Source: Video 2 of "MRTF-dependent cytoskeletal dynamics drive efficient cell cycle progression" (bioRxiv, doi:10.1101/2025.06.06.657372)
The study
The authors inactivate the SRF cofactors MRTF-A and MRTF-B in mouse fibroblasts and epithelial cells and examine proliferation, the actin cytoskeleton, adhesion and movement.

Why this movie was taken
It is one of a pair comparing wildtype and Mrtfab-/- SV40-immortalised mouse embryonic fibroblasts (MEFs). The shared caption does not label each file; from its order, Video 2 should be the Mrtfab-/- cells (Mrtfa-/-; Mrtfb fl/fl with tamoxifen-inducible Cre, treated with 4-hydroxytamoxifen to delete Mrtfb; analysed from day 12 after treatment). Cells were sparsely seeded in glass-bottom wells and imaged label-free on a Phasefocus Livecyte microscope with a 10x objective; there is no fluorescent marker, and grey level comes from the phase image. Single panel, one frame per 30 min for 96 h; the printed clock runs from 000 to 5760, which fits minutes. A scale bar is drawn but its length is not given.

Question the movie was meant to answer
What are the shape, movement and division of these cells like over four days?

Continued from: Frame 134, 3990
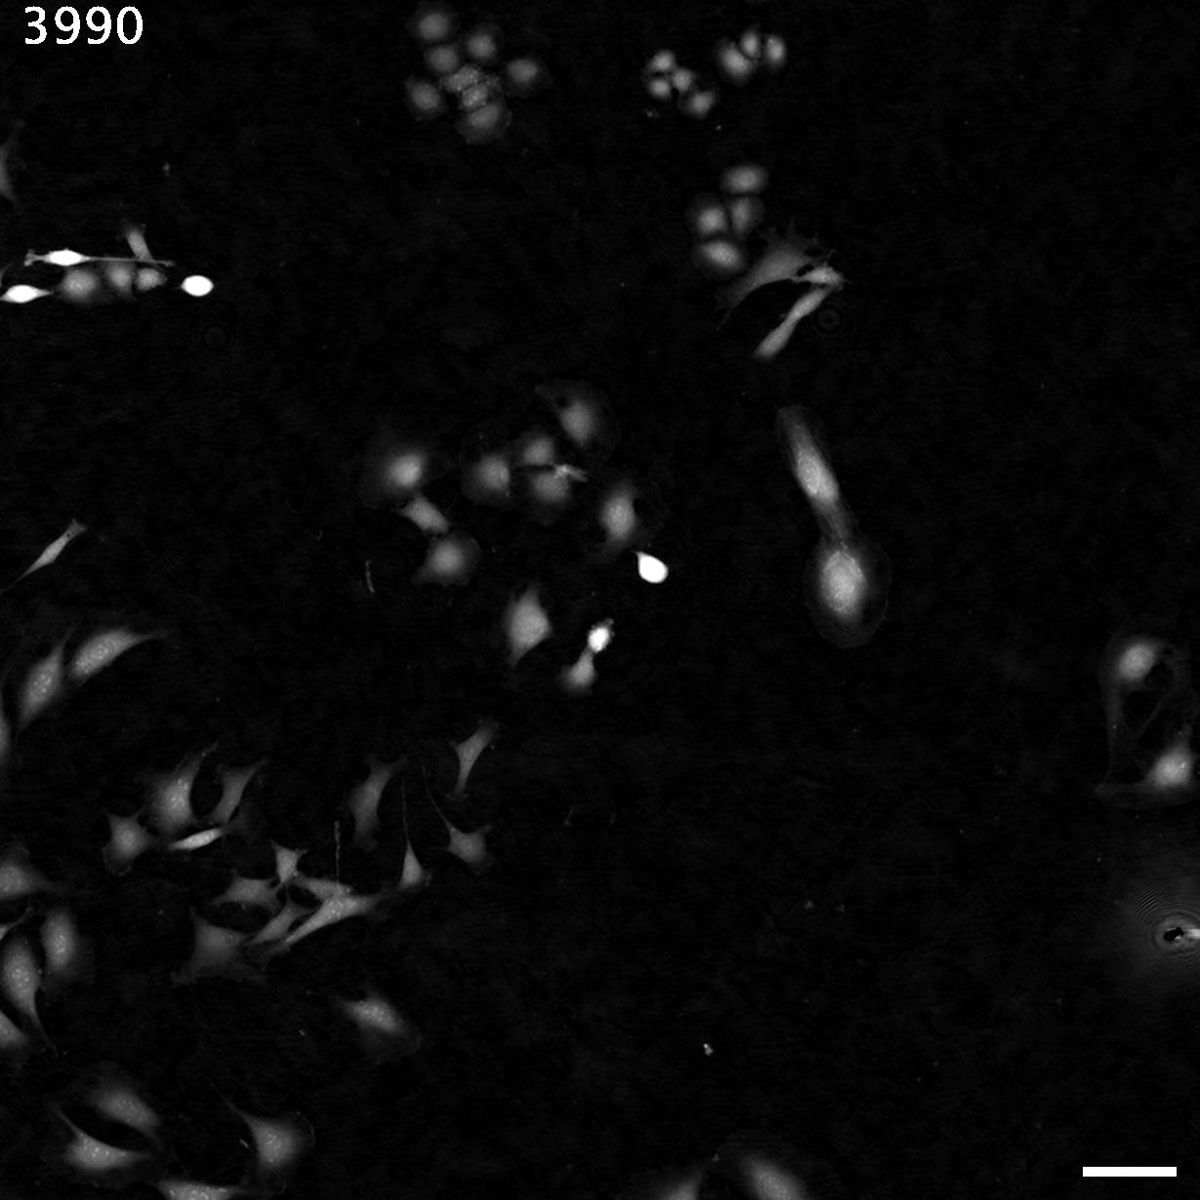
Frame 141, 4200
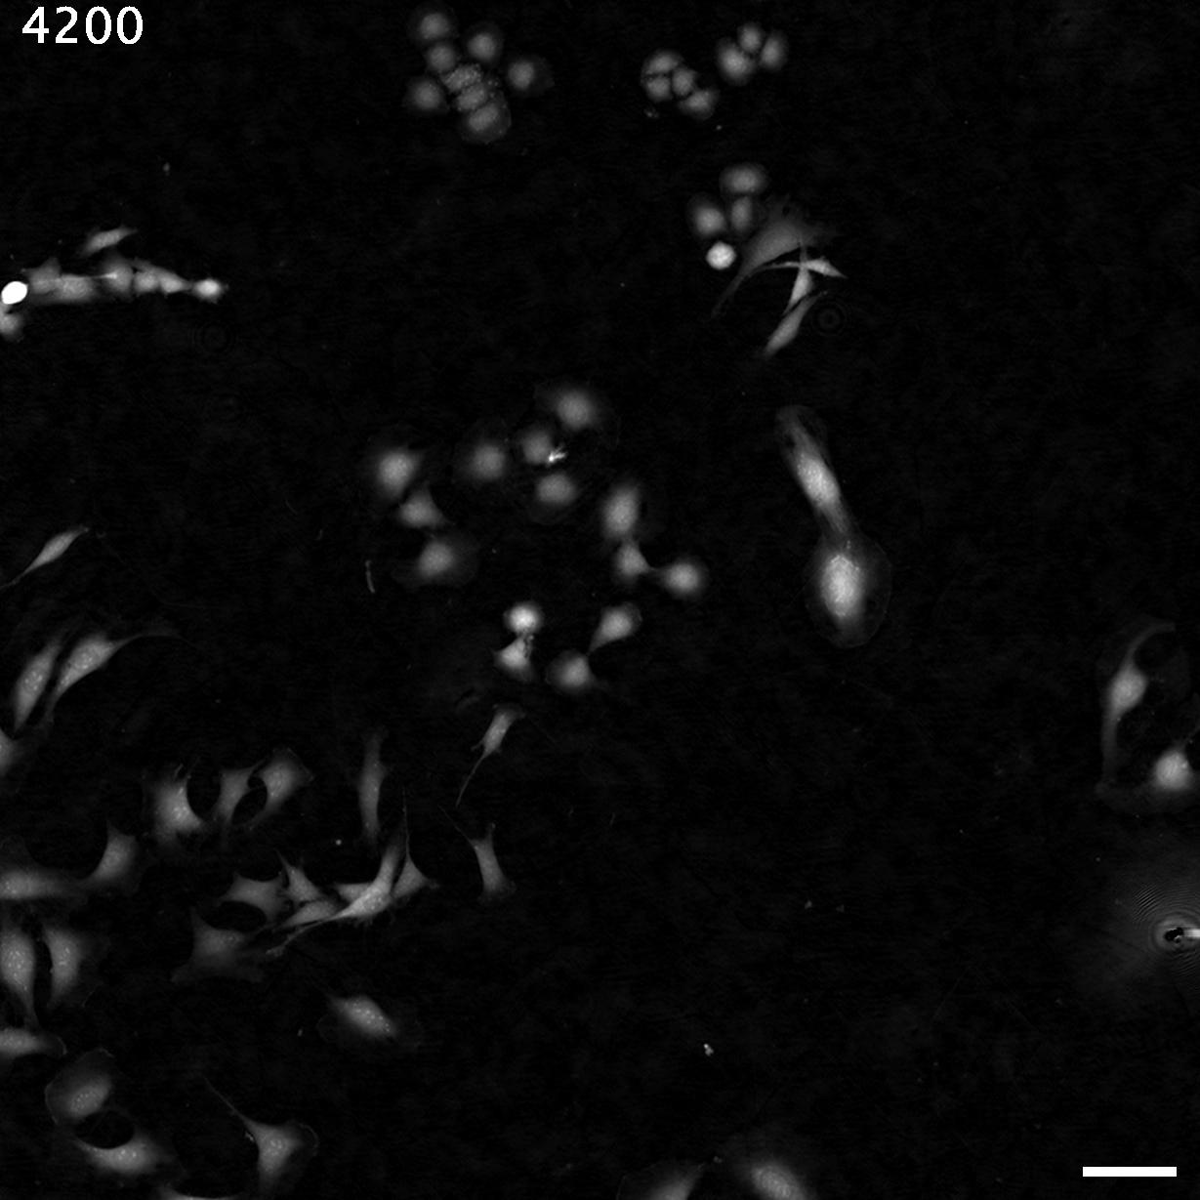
Mid-field cells are now dividing in quick succession. Two of them, on opposite sides of the lower ring and born from different mothers, were both spheres at 4020 and two-lobed at 4050; one had still been spread at 3990, so it rounded within 30 min and cleaved within the next. Their own births were near 1260 and 1800, so their cycles lasted about 46 h and 37 h, and the coincidence needs no shared ancestry.

Their exits from mitosis differ. One pair began re-spreading by 4080, its daughters moving apart on a thin link. The other stayed compact until about 4140 and is only now flattening, with the daughters still touching. Cortical rounding and furrowing thus look prompt and uniform, while re-adhesion varies, perhaps with how soon each daughter rebuilds substrate contacts. The pair born at 3960 has separated but is already rounding up around thick centres.

In the upper-left cluster, the outer sphere also cleaved by 4020, and its daughters rejoined the chain. The lowest cell of the upper four-cell clump has just rounded, probably for mitosis.

Polarised cells keep moving: one slender cell appears to have slid past a neighbour and spread, and one long-tailed cell has shortened its tail, so stalled rears do eventually release.

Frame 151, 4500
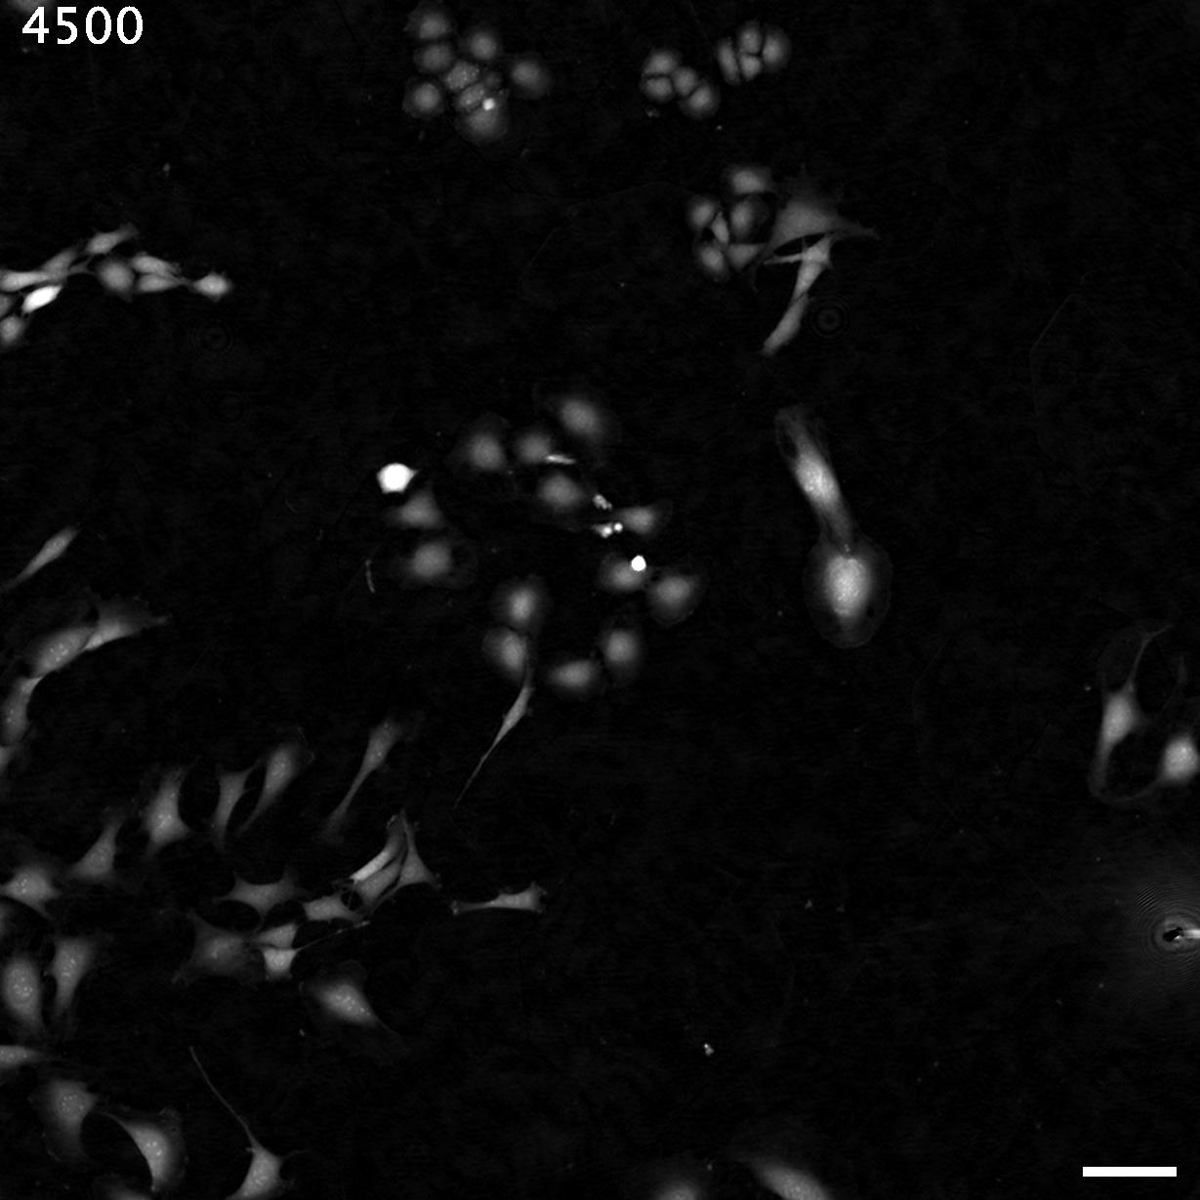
Division continues in both cell types, but one unpolarised cell leaves mitosis untidily. A mid-field cell was a sphere at 4260–4290, yet at 4320 it broke into several unequal bright pieces instead of two clean daughters. One piece had re-spread beside the site by 4440 as a small cell. Another became a smooth dense ball that shifted onto a neighbour and has not flattened, and irregular fragments remain between them. One living daughter is therefore likely; the ball could be a slow or dying sister, and the fragments were probably shed during cleavage, though drifting debris cannot be excluded.

Two polarised cells, spread at 4260, were compact with tethers at 4290, formed two spheres each by 4350 and were elongating by 4410. Such rapid re-spreading shows that adhesion can be rebuilt promptly. In the clump beside the crescent cell, the sphere divided and another member followed near 4350, making six; these two lower cells had not divided in the first 70 h. The last undivided member of the topmost pairs also divided, giving eight packed cells. Another mid-field cell has just rounded.

Movement remains stretched rather than smooth: a slender cell extends its front to touch a mid-field daughter while its tail tip stays anchored, supporting slow rear release. The large elongated pair is unchanged.

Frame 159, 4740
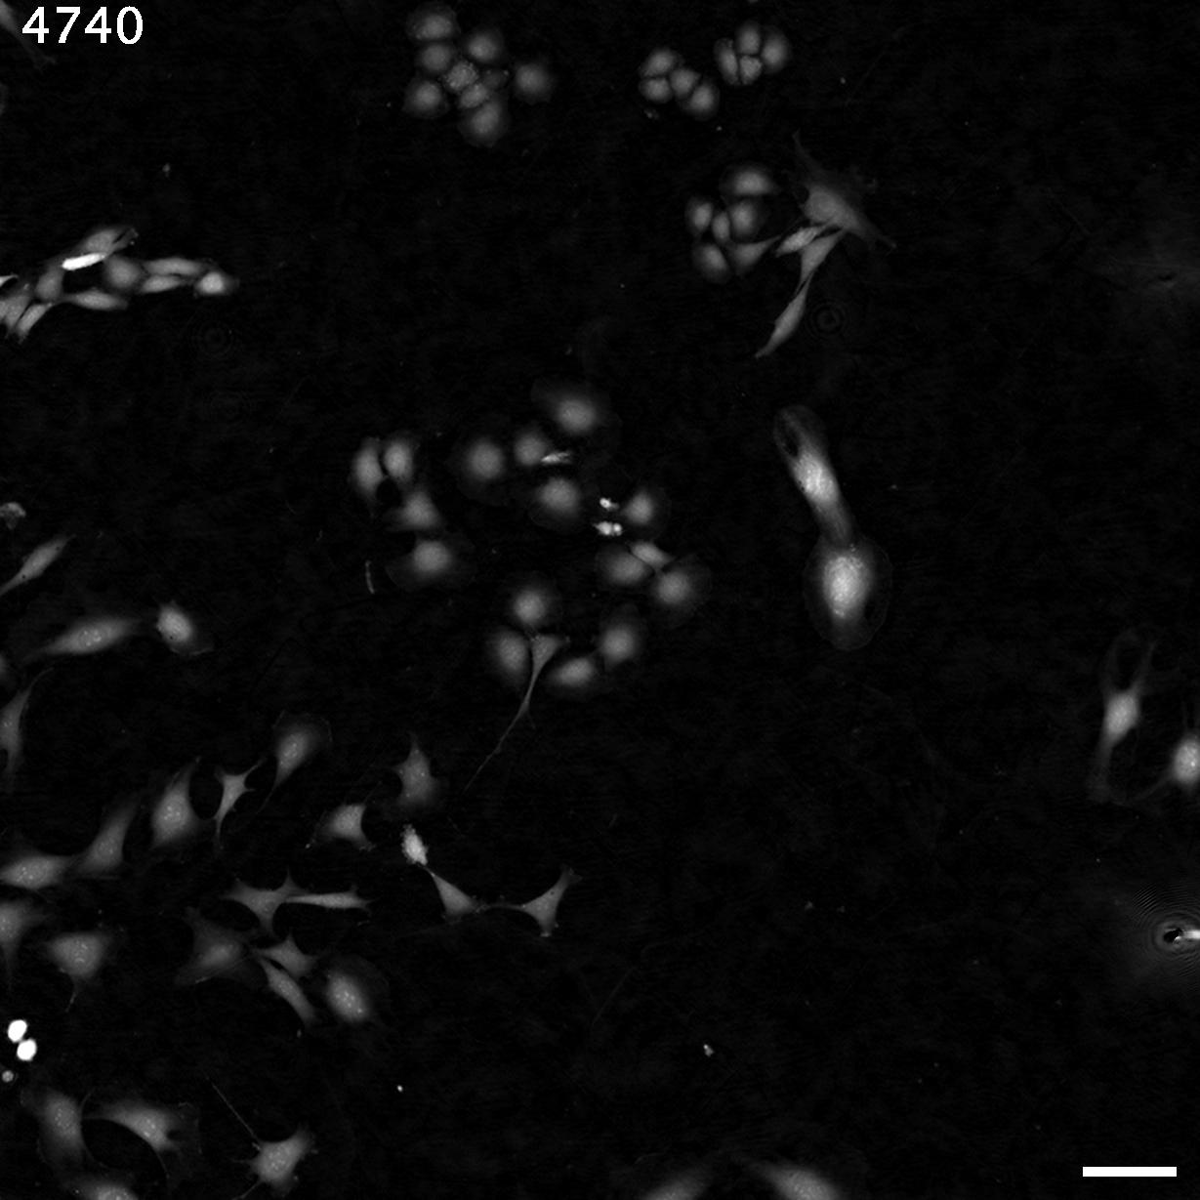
The polarised cells now show how much tension their slow rears can hold: when contacts give way, the cells recoil. The packed edge group broke up after 4530; one cell pulled away to join the slender cell above. By 4620–4650 its two former neighbours had collapsed into a thick, rough-edged rod. Two cells re-emerged by 4710, so the count suggests contraction and overlap rather than mitosis, implying appreciable contractility in at least these cells.

True mitosis continues. A polarised cell, still spread at 4650, was a sphere at 4710 and cleaved by 4740. The outer mid-field sphere split by 4560 and its daughters re-spread side by side; the compact upper-left cell also divided by 4560.

The dense ball left by the untidy mid-field division flattened between 4590 and 4650 into a small spread cell wedged against its neighbour. Both daughters of that division are therefore attached, one within about two hours of cleavage and the other after nearly five, while the fragments beside them have not changed. Re-adhesion, more than cleavage, is what varied.

The slender visitor has wedged its broad front between mid-field cells, tail still trailing, while they barely move.

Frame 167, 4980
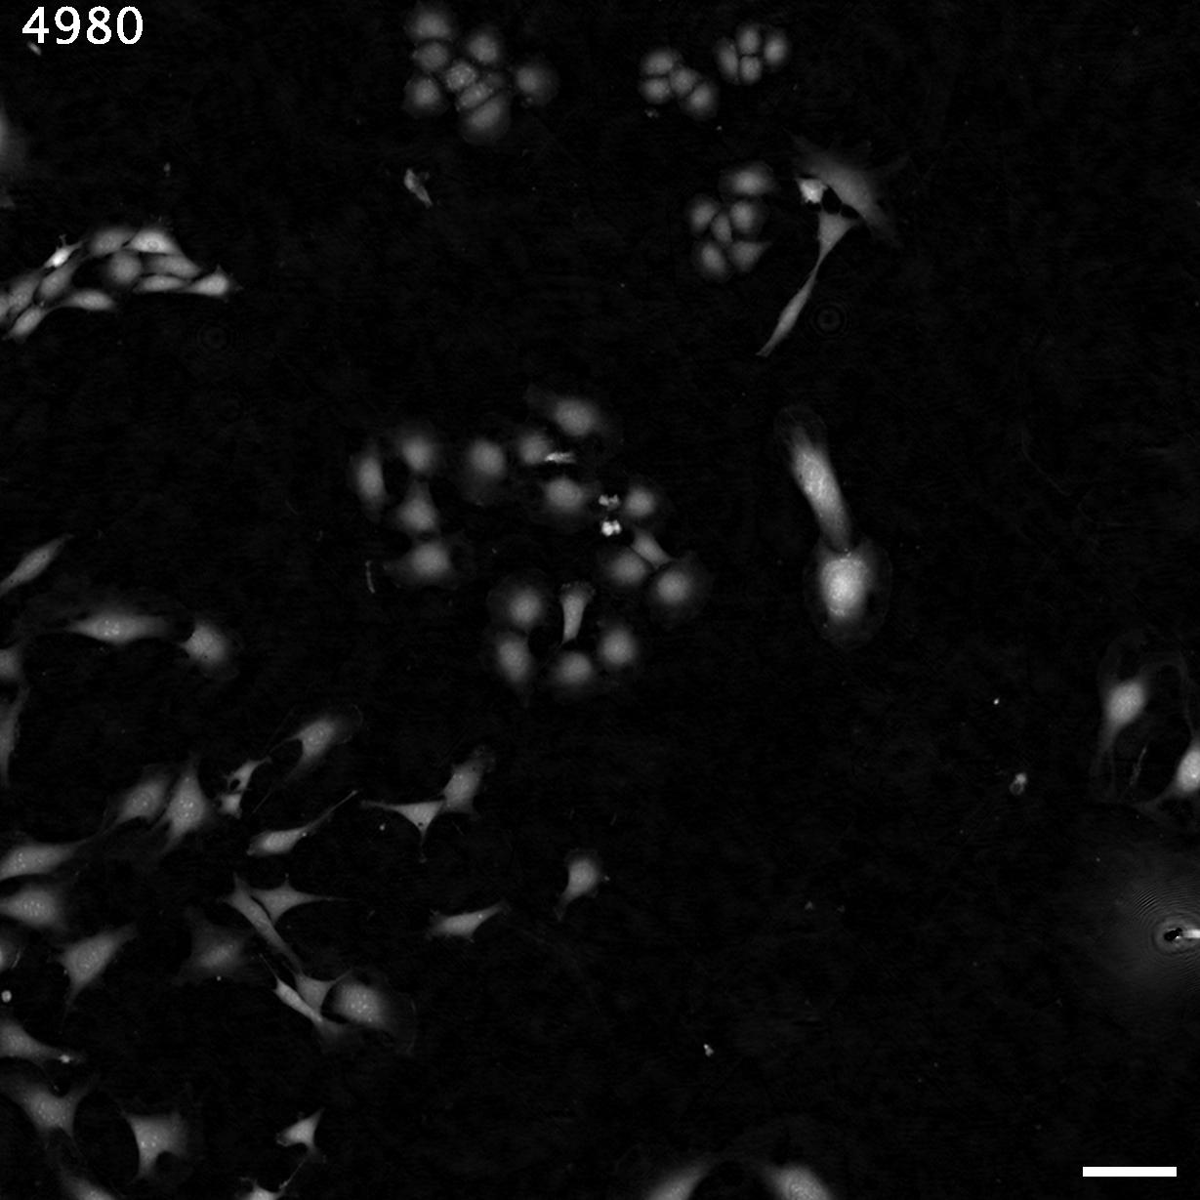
The polarised cells' slow rears finally let go in this interval. The slender visitor pulled forward against its anchored tail until 4920. By 4950 the tail was gone and the cell was a short, blunt wedge among the mid-field cells, as expected if the front's adhesions outlasted the rear's. Release is therefore delayed rather than blocked.

In the edge group, one re-emerged cell stretched into a T, bridging to its lower neighbour until 4890. By 4920 the bridge had gone and it was shortening into a compact star. The outermost neighbour became dense at 4950, then re-spread as one cell by 4980, so this was probably contractile recoil, not mitosis.

Two others did divide. A small star-shaped cell was a sphere from 4830 to 4890, then two small linked daughters. The long-tailed cell rounded by 4830, cleaved by 4860 and had re-spread by 4950. Daughters of the earlier left-edge mitosis flattened by 4830.

Mid-field cells and the compact clumps show little travel. Beside the crescent, one cell has just compacted, cause unclear.

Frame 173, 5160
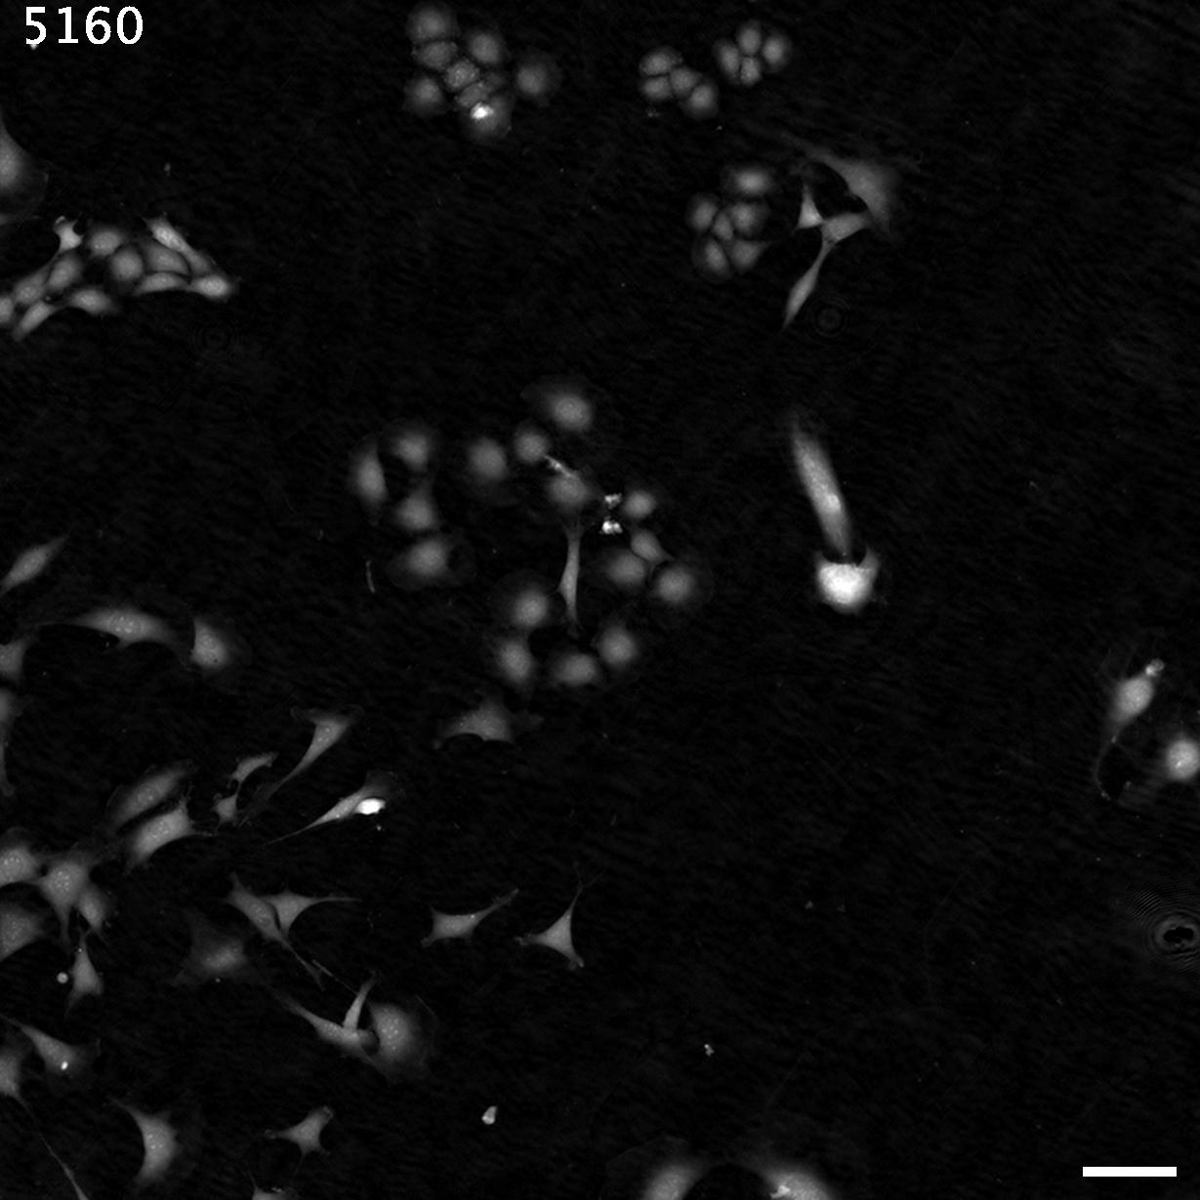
The polarised cells show both mitosis and repolarisation here. One triangular cell, spread at 4980, was dense with tethers at 5010, a sphere at 5040 and cleaved by 5070; its daughters had re-spread by 5130. Release, cleavage and re-adhesion thus took about 2.5 h.

The compact star and its upper neighbour parted after 5010, and that neighbour moved off and broadened. The star touched a slender cell at 5130, but by 5160 a dense body sits at that contact, so it probably collapsed there, through recoil or mitotic rounding. The wedge among the mid-field cells shortened until 5040, then extended back toward the cells above, so it has rebuilt an axis while its neighbours barely travel.

The large elongated pair finally changes: its lower member lost its wide skirt and thickened, retracting or preparing to divide. The compacted cell beside the crescent re-spread singly, so it did not divide. The bright spot on the uppermost clump is probably drifting debris that landed there.

